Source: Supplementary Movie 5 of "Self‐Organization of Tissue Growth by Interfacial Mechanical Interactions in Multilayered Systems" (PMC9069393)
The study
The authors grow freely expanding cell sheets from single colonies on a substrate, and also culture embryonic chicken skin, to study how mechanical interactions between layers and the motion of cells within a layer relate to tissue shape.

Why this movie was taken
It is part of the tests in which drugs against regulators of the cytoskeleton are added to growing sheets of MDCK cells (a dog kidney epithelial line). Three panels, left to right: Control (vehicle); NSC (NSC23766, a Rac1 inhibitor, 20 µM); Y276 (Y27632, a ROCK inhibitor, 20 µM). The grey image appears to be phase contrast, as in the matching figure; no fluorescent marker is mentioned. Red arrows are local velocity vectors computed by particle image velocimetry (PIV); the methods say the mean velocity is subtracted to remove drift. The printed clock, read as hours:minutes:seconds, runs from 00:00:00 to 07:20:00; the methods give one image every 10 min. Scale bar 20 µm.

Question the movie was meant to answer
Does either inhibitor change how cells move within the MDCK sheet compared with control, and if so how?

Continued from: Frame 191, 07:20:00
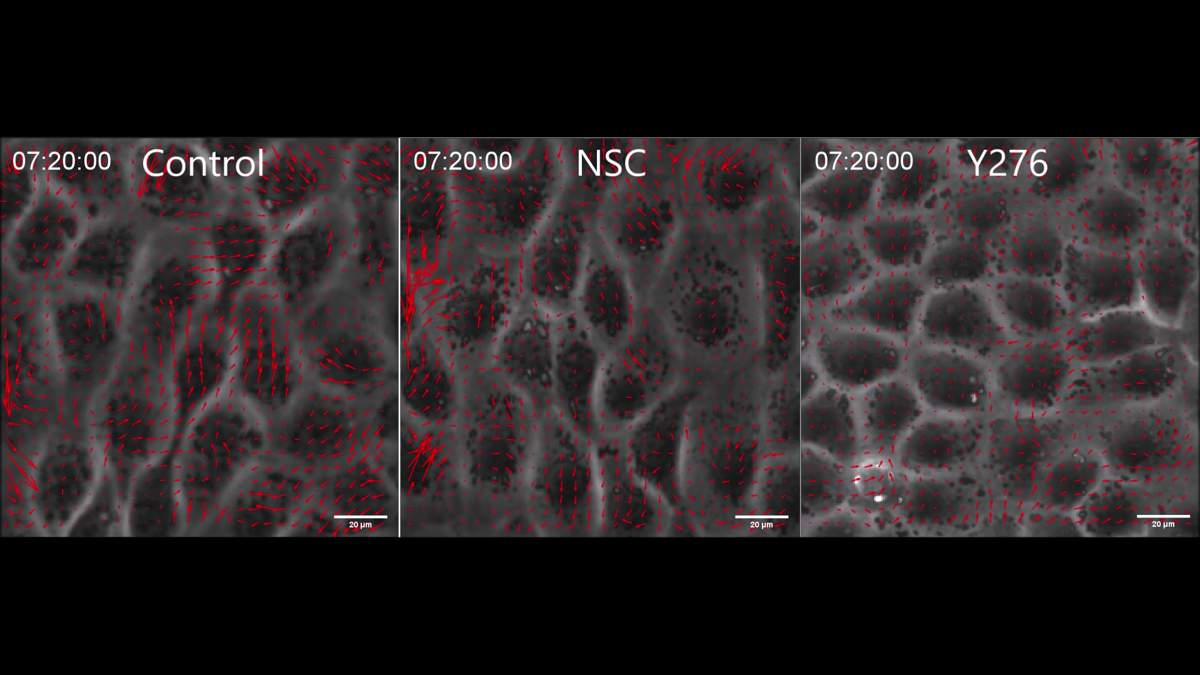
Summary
An MDCK sheet moves as a linked tissue. Rac1-driven protrusion normally supplies traction, ROCK-driven myosin supplies tension, and cadherin junctions pass pulls between neighbours. The control sheet streams locally from the start and keeps re-routing. Opposed streams shear past each other at about 02:00–02:30, then curl into a swirl by 03:00. Later streams stretch the cells between them, and followers advance in sequence from 05:00 to 06:50, without visible gaps. The field loses about 40% of its cells as the rest enlarge, so this sheet is spreading as well as flowing.

The Rac1-inhibited sheet is nearly static for four hours. From about 04:00 it is slowly drawn out, its cells become narrow and upright, and relative motion more than doubles by 07:20.

The ROCK-inhibited sheet stays joined but stretches and shortens. Its two sides move apart at up to about 30% per hour from 01:00 to 02:20, lengthening cells into slabs. An inward stream at 02:40–03:20 then shortens them into polygons. It spreads again near 05:00, shears, and slows by 07:20. Forces were not measured.

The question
Partly. Measured from the images after removing each field's mean shift, relative speed before 04:00 averages about 12 µm/h in control, 10 with ROCK inhibition and 4 with Rac1 inhibition; after 06:00 the values are about 11, 8 and 8. Rac1 inhibition therefore goes with weaker motion, coordinated over shorter distances and times, but the difference shrinks. ROCK inhibition barely changes speed in this field. Its motion is coordinated over the same distance as control, not further, but keeps its direction for less time.

Attribution to the drugs is limited by one field per condition, no pre-drug period and unknown time since addition. The control also begins more crowded, with about 1.5 times as many cells as the Rac1-inhibited field. The subtracted mean shift is large in control, reaching over 20 µm/h; it may be migration or stage drift. Many long edge vectors are unreliable.

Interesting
First, Rac1-inhibited cells start with faint borders and dense granules, but by 05:20–07:20 many are narrow and upright with clearer borders, just as motion rises. Cell number hardly changes, so this is elongation rather than compaction. Waning inhibition or a pull from outside the field could cause it. I am fairly sure of the change and unsure of its cause. Active-Rac assays and fresh drug would test it.

Second, ROCK-inhibited cells elongate as their sheet is stretched and shorten as it is compressed, so shape follows tissue strain. A later set, flattened across a stream, stays flattened for at least half an hour after it collapses at 06:20, suggesting slow relaxation. Confidence is moderate; stretch-and-release with cell tracking would test it.

Third, rounding cells need not leave the sheet. A beaded Rac1-inhibited cell becomes two cells by 00:30, and a ROCK-inhibited pair settles side by side by 03:50, both probably divisions. Another ROCK-inhibited cell fragments around 03:50, with two adjoining cells at the site by 05:00; division with blebbing or death are both possible. Histone and caspase reporters would distinguish them.

